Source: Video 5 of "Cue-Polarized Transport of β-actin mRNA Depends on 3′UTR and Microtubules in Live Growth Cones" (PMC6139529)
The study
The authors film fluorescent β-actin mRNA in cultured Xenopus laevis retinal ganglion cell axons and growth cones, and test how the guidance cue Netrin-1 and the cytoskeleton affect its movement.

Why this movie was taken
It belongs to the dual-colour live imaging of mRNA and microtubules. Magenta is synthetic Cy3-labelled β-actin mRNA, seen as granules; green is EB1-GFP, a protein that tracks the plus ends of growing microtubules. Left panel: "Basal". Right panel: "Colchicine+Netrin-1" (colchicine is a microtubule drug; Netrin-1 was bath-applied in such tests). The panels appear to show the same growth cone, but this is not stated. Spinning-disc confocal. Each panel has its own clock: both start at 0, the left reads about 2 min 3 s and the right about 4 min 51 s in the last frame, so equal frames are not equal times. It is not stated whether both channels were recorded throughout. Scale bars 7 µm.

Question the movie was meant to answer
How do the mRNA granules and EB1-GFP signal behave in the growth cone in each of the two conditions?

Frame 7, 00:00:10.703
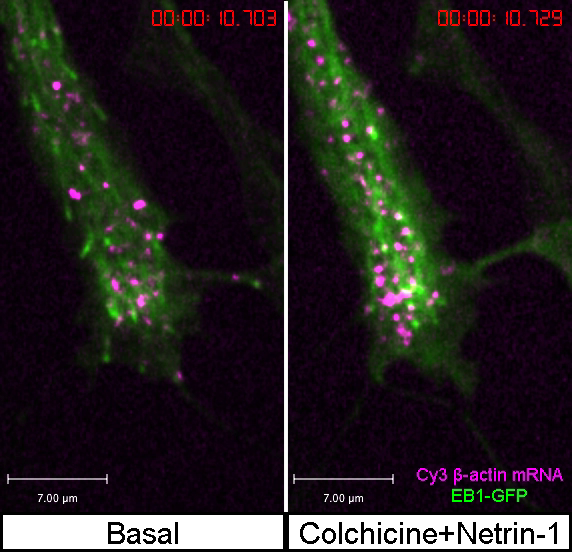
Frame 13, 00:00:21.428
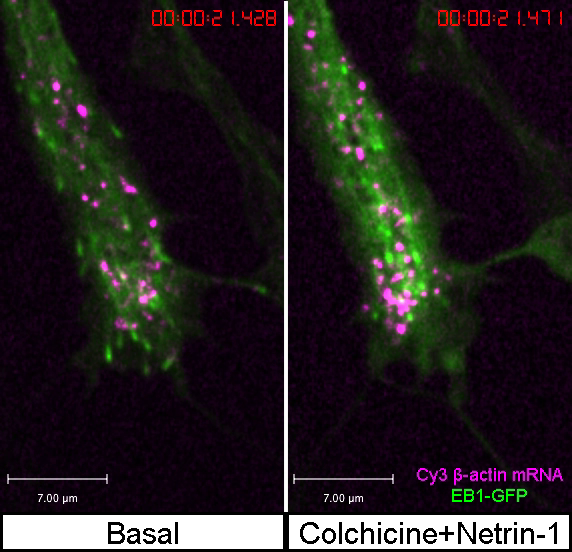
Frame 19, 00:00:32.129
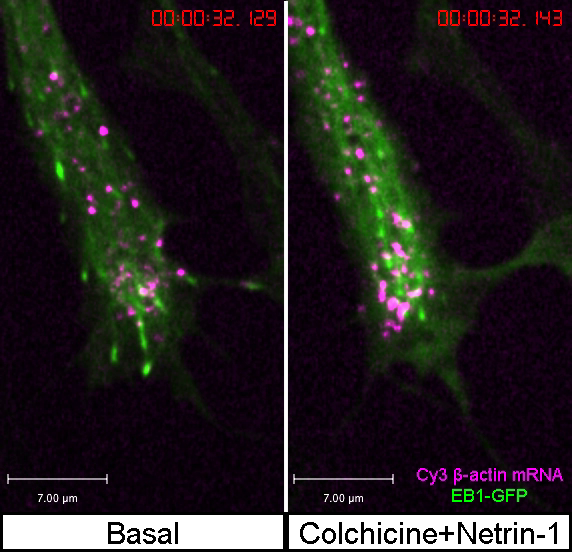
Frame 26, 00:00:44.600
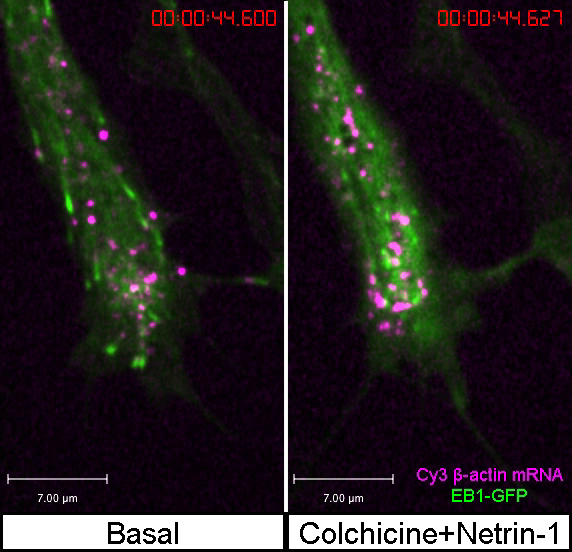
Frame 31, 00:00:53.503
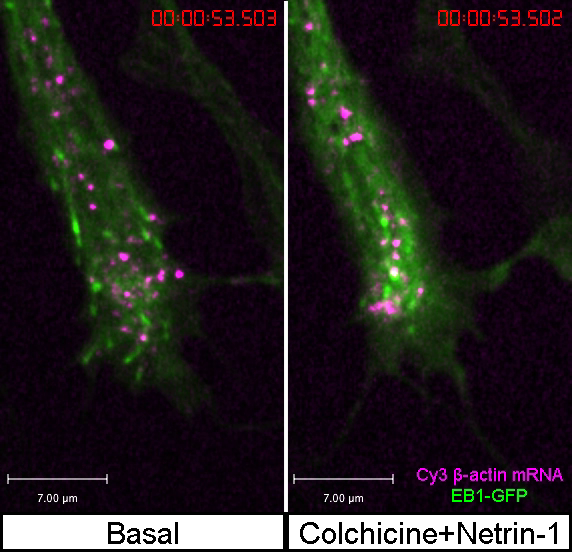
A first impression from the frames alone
A persistent EB1-excluding round void in the shaft, repeatedly bordered by β-actin mRNA granules. Seen: a dark, roughly round void a little under 1 µm across (my estimate from the scale bar) recurs in the diffuse EB1-GFP from early in the recording to about 2:10. It seems to sit somewhat farther back up the shaft later on. Granules often abut it: a large one just tipward near 0:21-0:32, several around its rim near 0:44-0:46, and a bright one beside it from about 1:20 to 1:40. The notes do not mention it. Established: in Xenopus retinal axons, RNA granules are reported to associate with late endosomes that act as translation platforms. Inference: the void may be a large endosome, vacuole or mitochondrion that holds or carries mRNA, so some granules treated as anchored could be docked on an organelle instead of on microtubules. Chance contact in a crowded shaft has not been excluded.

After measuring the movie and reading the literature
Dark hole is real; no excess mRNA contact
In one drug-treated frog nerve fibre, a round dark hole about 0.7 µm wide, probably an organelle, lasts for over two minutes, but messenger RNA granules were not measurably closer to it than to comparison spots in the same crowded fibre.

Two needed tests cannot be run on this file: an organelle marker and a z-stack. What the hole is, and whether RNA sometimes docks on it, are therefore untested. All counts concern one void in one axon.

The hole itself is real. In the EB1-GFP channel of the Colchicine+Netrin-1 panel, a round void lies in the shaft from the first frame and can be followed for about 90 frames, roughly 2 min 40 s. It is about 0.7-0.85 µm wide, is among the three strongest dark spots in every frame printed, and moves rearward about 2.4 µm, over half of it in frames 24-32. A neighbouring neurite stays still. An independent scan breaks the track at the refocus of frames 32-34, though position is continuous. Green is raised at granules, so they do not make the hole. An organelle that excludes EB1-GFP is the simplest reading; its size matches vacuoles in Xenopus spinal growth cones.

The link to mRNA is not supported. A granule lay close to the void in 54 of 90 frames (60%), against 70% for shifted and time-shifted controls and 64% for other dark spots. Counting only the rim gives no significant excess either (p=0.31 and 0.22), although a wider ring, beyond the rim, gives p=0.01 after the fact. Single-granule stays were shorter than in controls. The test would catch permanent docking, but only 30% of cases in which docking fills 30% of frames. The large bright granule near 1:20-1:40 mostly lies more than 1 µm from the void centre.

One episode points the other way. During the rearward burst, 1 of 14 nearby granule tracks kept pace with the void, while granules slightly farther off did not. Without that track the correlation roughly halves; outside the burst it vanishes at lag 3 and is 0.45 on nine pairs at lag 5. Control positions give as long a contact about 6% of the time, and a companion void moves too, so shared movement is as good an explanation as tethering.

One other movie can test the void and shows no clear equivalent by eye, with unverified automatic candidates. The passages and figures read in the source do not mention it; Fig. S5 shows some RNA granules overlapping LysoTracker. β-actin mRNA on endosomes in RGC axons has been shown directly. This is most likely an ordinary organelle shadow with chance neighbours.

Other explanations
1. Endosome/lysosome carrying mRNA (reader's idea), about 12%. For: known biology in the same kind of axon (PMC6333918); of 14 granule tracks (4 frames or longer) that came within 0.85 µm, 1 moved with the void during the burst, with near-granule axial step -3.51 vs void -3.27 px/frame (7 steps) and +0.29 for granules 12-20 px away; near-granule correlation r=0.82 at lag 3 and 0.94 at lag 5; even outside the burst r=0.45 at lag 5 (n=9). Against: r drops to about 0.40-0.43 without that one track and to 0.02 outside the burst at lag 3, n=18; equally long same-granule contact arises at control positions (7 of 8 frames, p=0.06); the granule goes from 6.3 px to over 12 px away while the void moves on, and its linking in a crowd is uncertain.
2. Mitochondrion, about 15%. For: mitochondria fill this region (Fig. 1D,E; Video 2). Against: MitoTracker shapes are largely elongated or clumped. Not tested in this axon.
3. Gap between microtubule bundles or focus effect, about 6%. Against: round, present on both sides of the refocus, moves as a unit. For: contrast drops at the refocus.
4. Compression artefact, about 2%. Checkerboard blocks sit at bright granules; green is higher, not lower, at granules.
5. Shared local movement or steric pushing as the cause of the brief co-movement: at least as likely as tethering, since the companion void also moved. The patch-flow test of this was inconsistent between regions, so it stays undecided.

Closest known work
PMC6333918 (opened, passages), nearest: RGC axons; about 25% and 35% of β-actin mRNA granules associate with GFP-Rab5a and GFP-Rab7a endosomes. Same idea; it used direct markers, whereas this void is unlabelled and shows no excess rim contact.
PMC3337222 (opened, passages): Xenopus laevis spinal growth cones have dye-labelled vacuoles 0.5-1.25 µm wide with a visible lumen. Same size class; different neuron, position and no mRNA.
PMC6890474 (opened, passages): RNA granules, including actin mRNA in rat axons, co-traffic with lysosomes through ANXA11. Labelled; not shown here.
PMC6139529 (opened): source; Fig. S5 LysoTracker overlap.
PMC11156585, PMC13601600, PMC4852451: search abstracts only, not opened.
Left as new: nothing beyond one unlabelled void seen by exclusion of EB1-GFP.

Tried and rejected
First tracker was seeded at a wrong coordinate; its numbers are not used; redone in a check. Rim enrichment by radial density, spatial shift, time shift and other dark spots: null. Dwell: null (shorter than controls). Co-movement: strong at first, traced mainly to one track and one episode; a residual r=0.45 at lag 5 outside it rests on 9 pairs. Patch-correlation flow disagreed between regions and is not relied on. Wider-annulus excess (p=0.01) set aside as post hoc and beyond the rim, but reported. Basal-versus-treated difference in dark-spot persistence is not read as a drug effect: one axon, different focus and texture. Not run: organelle markers, z-stacks, more axons (not available).

